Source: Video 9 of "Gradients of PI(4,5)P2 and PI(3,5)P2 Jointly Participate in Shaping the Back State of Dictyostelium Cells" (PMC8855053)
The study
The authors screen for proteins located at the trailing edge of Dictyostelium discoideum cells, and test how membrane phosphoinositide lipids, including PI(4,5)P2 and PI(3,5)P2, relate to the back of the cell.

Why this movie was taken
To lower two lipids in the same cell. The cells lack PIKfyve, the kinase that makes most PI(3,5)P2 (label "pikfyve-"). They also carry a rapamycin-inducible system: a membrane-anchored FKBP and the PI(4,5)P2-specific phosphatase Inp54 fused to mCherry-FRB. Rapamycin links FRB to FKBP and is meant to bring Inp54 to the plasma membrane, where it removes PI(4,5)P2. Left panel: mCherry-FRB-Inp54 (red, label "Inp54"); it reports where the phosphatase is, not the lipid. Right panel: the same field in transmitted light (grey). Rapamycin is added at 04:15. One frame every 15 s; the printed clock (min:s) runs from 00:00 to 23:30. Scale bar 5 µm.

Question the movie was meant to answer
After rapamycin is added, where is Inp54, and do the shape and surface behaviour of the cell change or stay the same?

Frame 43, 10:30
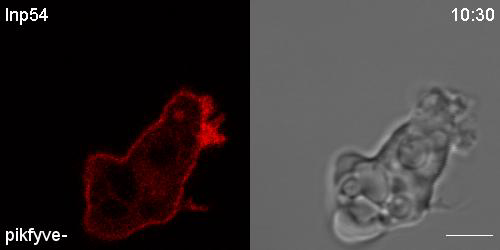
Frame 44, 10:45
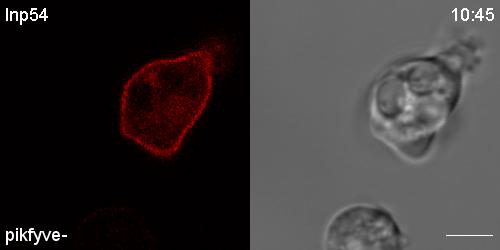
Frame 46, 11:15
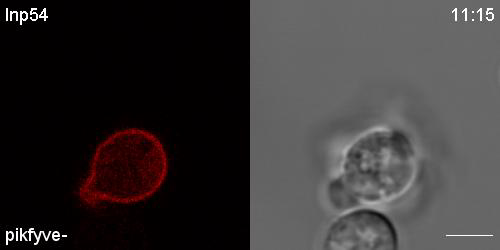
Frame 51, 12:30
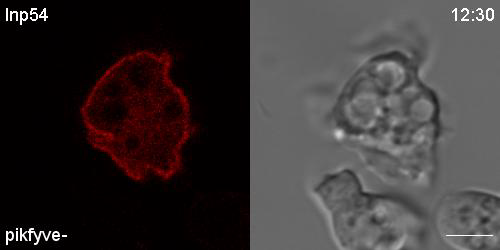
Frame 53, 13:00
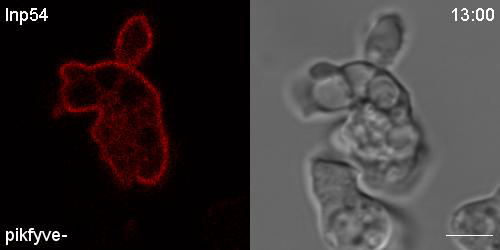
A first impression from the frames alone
Smooth, balloon-like bulges become a recurring protrusion type only after Inp54 has docked. Seen: before rapamycin the protrusions are pointed, lobed or ruffled. From 10:00 smooth, rounded, organelle-poor bulges recur (10:00, 10:30, 13:00-13:15, 15:15, 16:45, 19:45, 22:00, 22:45). My running notes counted 0 of 17 baseline frames against 18 of 55 later frames. Known: PI(4,5)P2 helps hold cortex to membrane, and blebs start where that attachment fails. Inference: the cell moves from actin-led to pressure-led protrusion as attachment weakens. The bulges appear at front, flank and rear, so weakening may be global. One cell, a four-minute baseline and no lipid or actin reporter leave the cause open.

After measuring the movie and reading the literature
Smooth bulges appear after a lipid-removing enzyme docks
One amoeba that lacks a lipid-making enzyme showed clear balloon-like bulges in none of 17 frames before a lipid-removing enzyme was called to its membrane and in 20 of 65 frames once that enzyme was visible there, a change the authors had already reported.

Amoebae can move by actin-driven ruffles and pseudopods, or by blebs: round bulges pushed out by internal pressure where the membrane parts from the actin cortex. Does this pikfyve- cell gain blebs once Inp54 reaches its membrane?

First, what cannot be settled. The decisive controls (FRB alone or inactive Inp54 in pikfyve- cells, many cells scored before rapamycin, actin and lipid reporters) are not in the material. The test I could run on timing came out against the claim for the short baseline: shifting the record in time gives p=0.20 for a 17-frame gap this empty. My two automatic detectors saw no difference, but they missed bulges visible by eye, so they count neither way.

What is seen, in one cell: Inp54 is cytosolic at first and clearly at the rim from about 07:30. In shuffled frames with the clock removed, clear smooth bulges were scored in 0 of 17 frames before rapamycin, 0 of the next 13, 1 of 10, then 19 of 55, in 9 separate runs. This nearly matches the first reader's count. Including borderline rounded lobes gives 3 of 17 before and 26 of 55 later. The first clear bulge is at 08:00, not 10:00.

The first reader's account is partly too strong. The cell does not switch over: ruffled, spread phases return at 14:00-14:45, 17:15-18:30 and 20:15-21:00. Bulges at several places do not show global weakening of attachment; that mechanism is untested.

The source paper settles novelty. It titles this video as increased blebbing, marks the blebs in Figure S8B, shows another cell in S8C, and compares 78 cells of each genotype in S8A: about 39% blebbing in Inp54/pikfyve- against 6% in Inp54/WT, as I read the bars. S8A compares genotypes after recruitment, with no bars before it. The Discussion already offers defective adhesion, raised contractility or cortical weakness.

Earlier work fits: in Dictyostelium a PI(4,5)P2 indicator is absent from fresh blebs. Two results complicate the mechanism: cells without the linker talin A bleb less (abstract), and a later PI(3,5)P2 reporter found no specific surface pool.

Two cautions on the record. Figure S8B shows moments absent from the movie and its times drift against the clock, so about five frames seem dropped (inference). Two red panels in S8B look identical. The bulges are real, most likely blebs, and already reported; about 70% that Inp54 recruitment is what raised them in this cell.

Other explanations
Causes, sharing the remaining 30%: 1) Rapamycin, buffer change or light acting on a pikfyve- cell, about 12%. For: bath disturbed at frame 18, cells in buffer, no pikfyve- FRB-only control. Against: Inp54/WT cells under the same treatment rarely bleb, which excludes a general handling effect but not a pikfyve- specific one. 2) Spontaneous bouts with a bulge-free baseline by chance, about 10%. For: circular-shift p=0.20, 9 bouts, an 11-frame later gap. Against: longest gap is frames 1-32; S8C. 3) Smooth actin-filled pseudopods or defocused lobes taken for blebs, about 8%. For: 15 s sampling, no actin reporter, cell leaves focus. Against: bulges at frames 53-55, 80 and 91 are sharp and rimmed with Inp54. Swollen vacuoles explain some lobes (frame 18, part of 55) but not those at 54, 80, 91.
Mechanism, if they are blebs: weaker membrane-cortex attachment about 50%; higher contractility or pressure about 30% (for: crumpled Inp54-rich rear and squeezed shapes, frames 43, 65-68; no direct evidence); weaker cortex about 20%. The paper names all three. Nothing here separates them.

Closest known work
Nearest: PMC8855053 (the source, opened): same cell, same claim, same proposed mechanism; nothing in the main finding is left as new. Nearest outside it: PMC4552846 (opened, passages): in Dictyostelium a PI(4,5)P2 indicator is absent from the bleb front just after extension and accumulates before retraction; PI3K-null fragments bleb more, PTEN-null less. Same: inositol lipids govern blebbing. Differs: microtubule loss and cut fragments, no Inp54 or PIKfyve. PMC6413885 (opened, passages): Inp54 recruitment expands actin waves in giant cells; no blebs in the passages returned. PMC10309190 (opened, passages): a later PI(3,5)P2 reporter; surface signal after fixation judged non-specific and never seen in unfixed cells, which bears on the premise of surface PI(3,5)P2, not on blebs. PMC12699424 (opened, abstract only): cells without talin A form smaller and fewer blebs, so losing a linker need not increase blebbing. PMC9037949, PMC7007555, PMC5800805 (not opened, abstracts in search): cortex rupture, pressure and actin regulators of blebs.

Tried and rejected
Opening-based protrusion detector on the red mask (1/17 vs 8/55) and contour-curvature arcs over 9 settings (no difference at any setting): both missed plain bulges, so their nulls were discarded. The circular-shift test was kept although it went against the claim (p=0.20). The first rim/interior measure was replaced by a peak-rim measure. Repeats sought in Videos 1, 5, 6 and 8: none comparable. Six searches plus a check showed no other paper on Inp54 recruitment and blebs in Dictyostelium; the search covers titles and abstracts only.

